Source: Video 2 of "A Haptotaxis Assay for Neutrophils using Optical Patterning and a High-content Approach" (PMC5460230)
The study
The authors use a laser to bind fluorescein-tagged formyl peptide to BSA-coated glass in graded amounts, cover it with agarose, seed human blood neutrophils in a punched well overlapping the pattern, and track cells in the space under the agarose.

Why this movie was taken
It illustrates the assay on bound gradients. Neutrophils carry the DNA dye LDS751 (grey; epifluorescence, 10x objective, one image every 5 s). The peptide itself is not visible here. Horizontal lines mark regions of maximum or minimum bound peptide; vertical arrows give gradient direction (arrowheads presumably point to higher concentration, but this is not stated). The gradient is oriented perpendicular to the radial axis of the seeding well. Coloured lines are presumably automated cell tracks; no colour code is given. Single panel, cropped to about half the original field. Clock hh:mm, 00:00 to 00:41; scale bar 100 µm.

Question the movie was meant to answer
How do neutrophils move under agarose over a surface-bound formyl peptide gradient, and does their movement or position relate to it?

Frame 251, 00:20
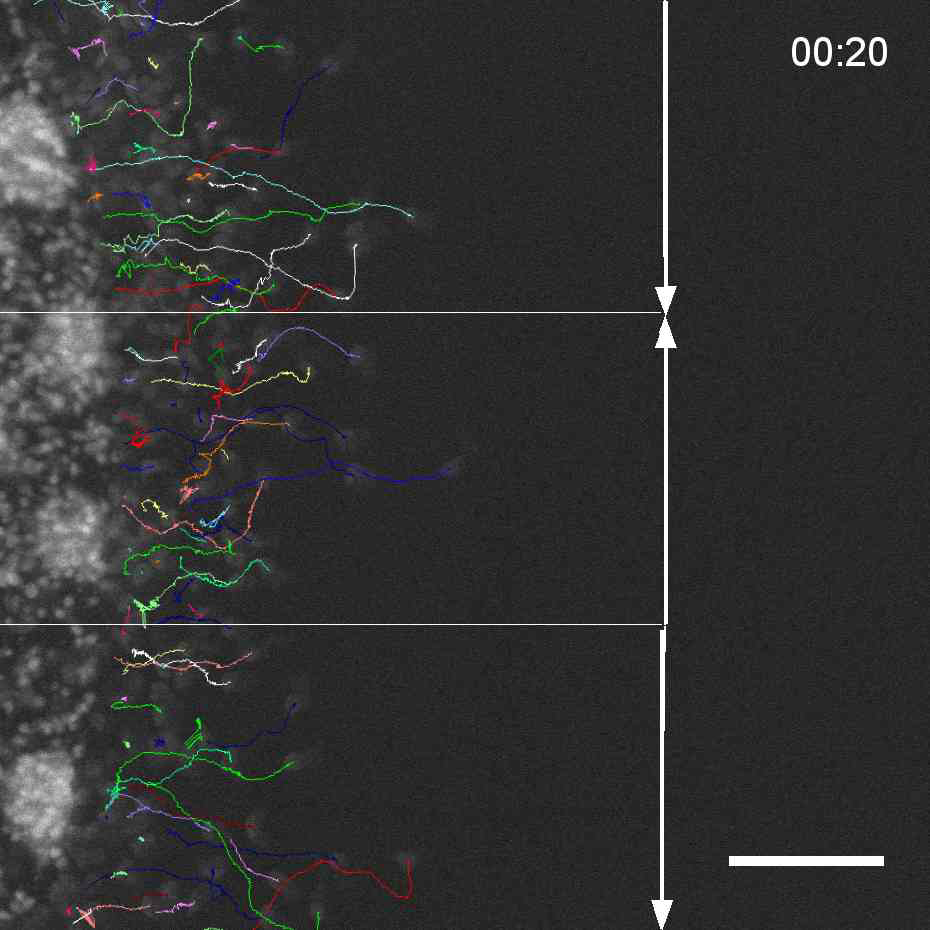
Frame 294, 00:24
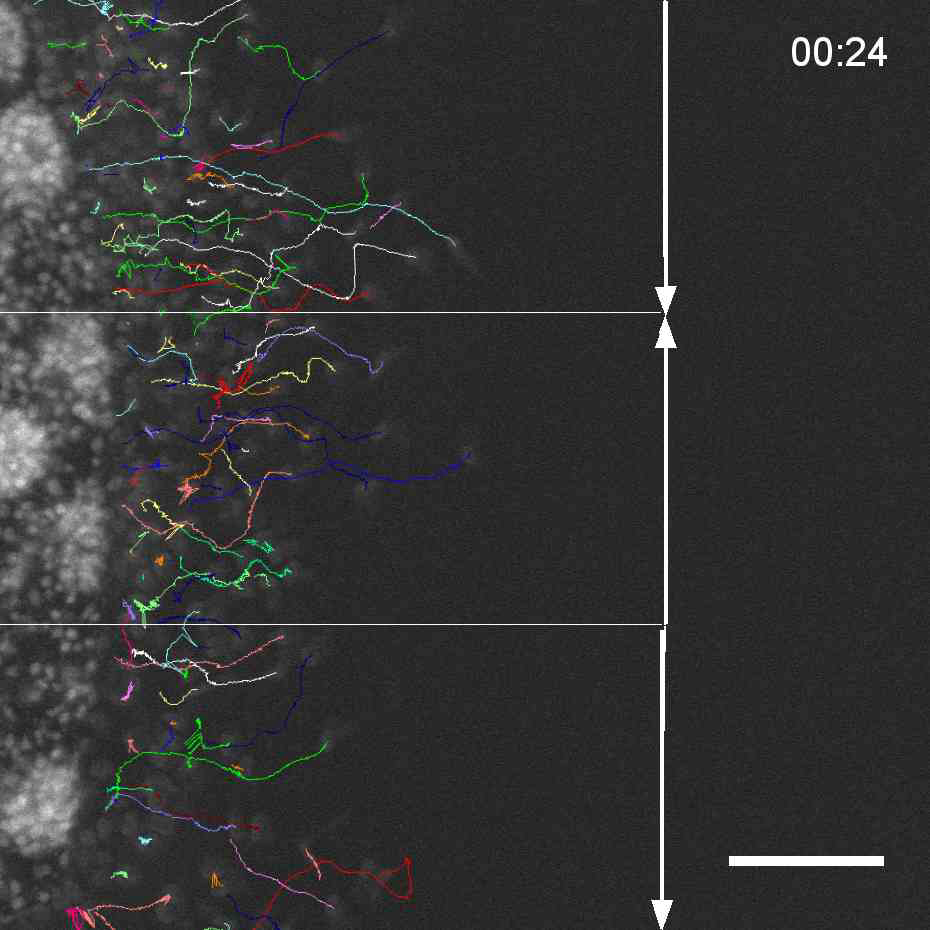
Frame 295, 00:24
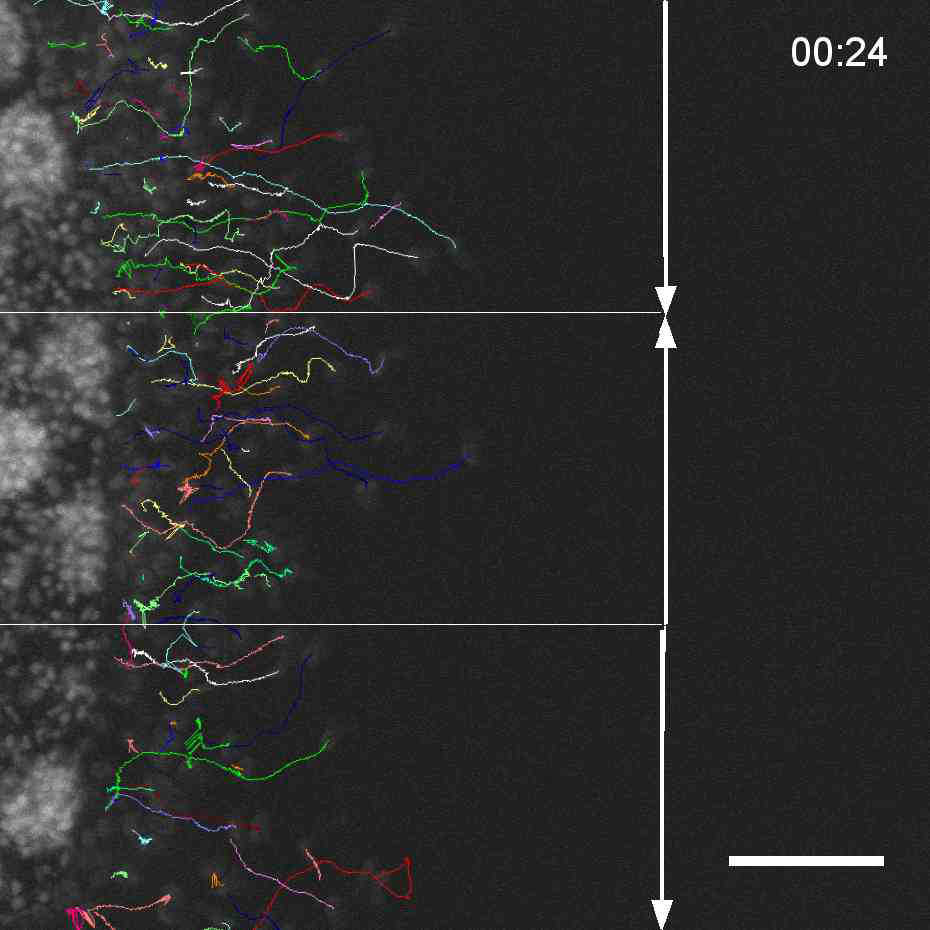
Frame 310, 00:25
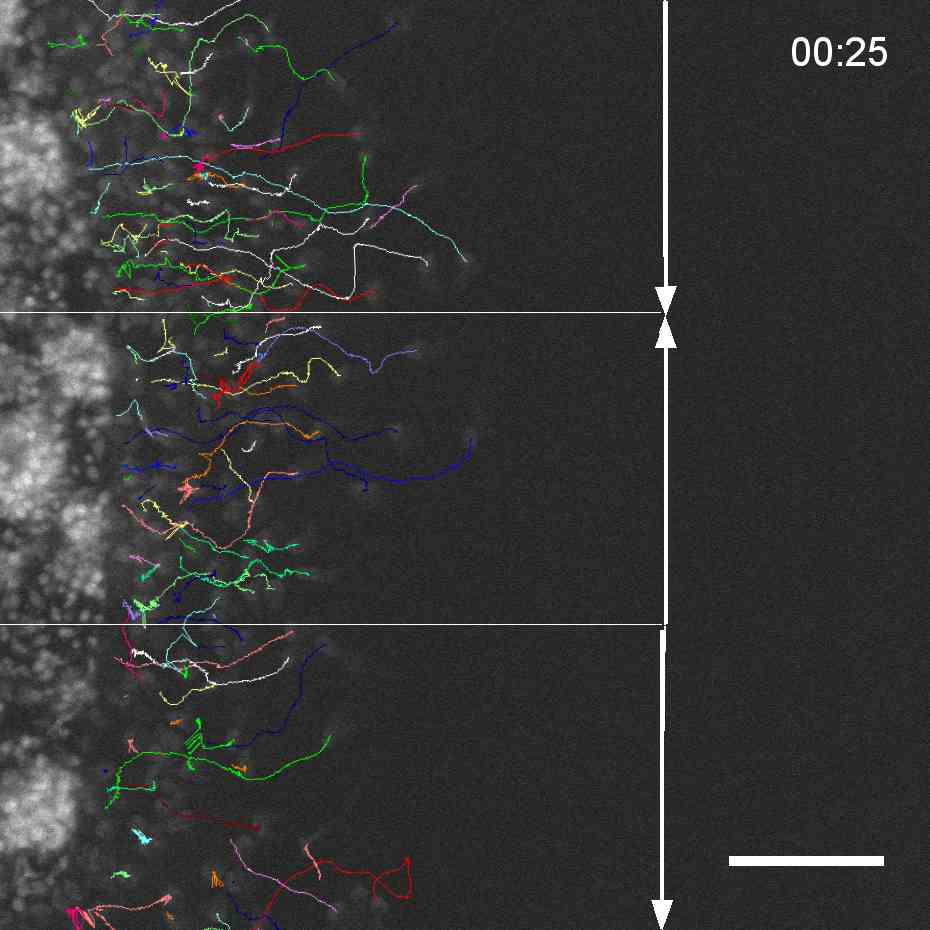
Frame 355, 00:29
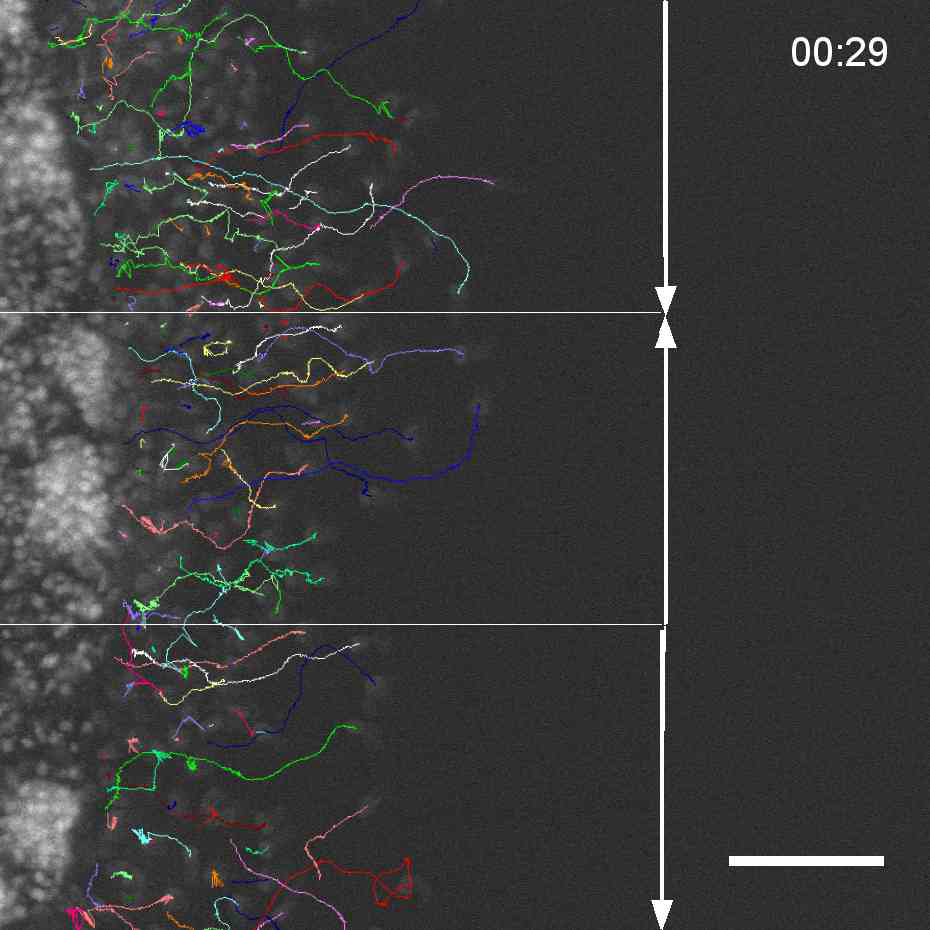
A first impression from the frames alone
Later neutrophils appear to retrace paths laid down by earlier cells. Several track pairs nearly coincide although the cells pass at different times. Below the maximum, a second track follows the curved path of an earlier cell up to its top. Nearby, a later track runs almost along an older mostly outward path. Another follows the arc made by an earlier cell in the middle band, and two leaders above the maximum converge on one path. Retracing a curve is harder to explain by shared outward travel than retracing a straight run. Possible causes are inference: a lifted agarose channel, membrane or chemoattractant trails left behind, or changes to the bound peptide. Neutrophils leave guiding trails for other cells in other work. Tracks are known to swap and join in this movie, so some overlaps may be artefacts.

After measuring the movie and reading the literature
Shared neutrophil paths are no more than chance
A few human neutrophils crawling under agarose run for a while along paths used minutes earlier by other cells, but such overlaps, especially the curved ones, are about as common as chance gives when many cells leave one well in the same direction.

Neutrophils leaving a crowded well under agarose head outward, so their paths often lie close together. The first reader noticed cells that seemed to retrace the curves of cells that had passed minutes before, as if following a channel in the gel or a residue on the glass. Neither gel nor residue was imaged, so any cause is untested here.

The four named cases show separate cells, with a leader well ahead when the second comes through. But in four of four the later cell leaves the older path. Below the maximum line it runs about a cell's width beside the arc and joins only near the top. The orange cell ignores its predecessor's bump. Above the maximum the shared stretch is about 40 px (26 um) before a right-angle turn. Only one case, the middle-band arc, is convincing: three cells use the same rising limb within about nine minutes, then part.

To ask whether this exceeds chance, I re-tracked nuclei after removing the drawn lines (204 usable tracks) and counted later tracks that stay within 8 px of an earlier path for 45 px or more. There are 46, against 36 +- 6 after shifting later tracks sideways. Curved runs, the key argument, number 11 against 9.2 +- 2.6. In the region of the named cases there is a surplus, 31 against 22 +- 4, above every shift; but its curved runs are at chance (6 against 6.3), and mirroring each track about its start gives the same total (32 real, 31 mirrored). Shared exit points would suffice, which is inference.

A trail should also steer. At lags of 2 to 12.5 minutes, headings of later and earlier cells within 5 px are uncorrelated (-0.01, interval -0.10 to 0.08). Against this reading, cells are 8-18% more often close to old paths than shifted tracks, and at longer lags a weak correlation (about 0.1) appears beside the path, though not on it.

How sensitive is this? With 10% artificial followers the heading test succeeds in 15 of 15 simulations, with 5% in 9 of 15, with 3% in 2 of 15. Common following is thus excluded; rare or brief following is not.

Video 4, a bound-gradient recording without drawn lines, shows no overall excess. Video 5 was too sparse and mixed; Videos 1 and 3 were not measured.

The source paper plots outward bias and single-cell persistence but not path reuse. The nearest work shows pioneer neutrophils opening space for faster followers beneath a liquid interface. The idea is reasonable; this movie does not support it.

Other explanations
(a) Trail following (lifted agarose, residue, altered peptide). For: 1 of 4 named cases (three cells on one rising limb), surplus of straight runs in that region, plausible mechanism. Against: no heading match at 2-12.5 min, curved runs at chance, 4 of 4 later cells leave the path, no overall excess in Video 4. As a common habit (>=10% of cells) about 2%; as a rare event in fewer, about 8%, not excluded. Mechanism untested.
(b) Tracker swaps or joins. For: about 80% detection and truncated tracks in the paper; zig-zag jumps visible (magenta, frame 130). Against: separate leading cell in 4 of 4 named cases. About 5%.
(c) Shared lanes from exit points, crowding or repulsion from the well. For: surplus survives mirroring about the start; outward bias in the paper's Fig. 7 and S5. Against: not directly tested; field-wide surplus small (46 vs 36+-5.6). Counted as part of the best explanation.
(d) Shared response to the bound gradient. For: cells lie on the same bands. Against: the authors saw no clear preferred orientation to it and step speed did not depend on orientation (Fig. 6d). Not separately tested here.

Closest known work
Nearest: PMC12140350 (opened, passages read): neutrophils under a deformable liquid interface; pioneer cells lift it, trailing cells move faster. Same: first cells open space for later ones. Differs: speed in droplet channels, not path retracing; the interface relaxes after passage.
PMC8257581 (opened, passages): MDCK, Caco2, RPE1 leave lasting footprints that attract the cell back and ease movement of later batches. Differs: epithelial cells on micropatterns.
PMC7806483 (opened, passages): human neutrophils leave membrane trails that attract monocytes; cites CXCL12-containing trails guiding CD8 T cells. Differs: no neutrophil retracing another neutrophil's path in the passages read.
PMC12889812 (opened, passages): neutrophils push epithelial cells apart. PMC12307229 (not opened, abstract only): leukocytes transiently dilate a path.
Left as new: nothing positive. What remains is a negative test of neutrophil path reuse under agarose; my six searches found no paper making that test.

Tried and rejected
Overlay removal using the darkest colour channel: left dark trails along old tracks that could hide retracing; replaced by luminance with line masking. Recovering the authors' own tracks from coloured pixels: only 47 fragments, not used. Sideways density around earlier paths without a null: apparent 1.5-fold peak, mostly reproduced by shifted tracks (real/shifted 1.08-1.18). Run widths of 5, 8 and 12 px compared; only 12 px exceeds every shift for all runs, and mirrored tracks account for most of it. An earlier draft put the detection limit at about 5%; repeated simulations show 10% is the safe limit.

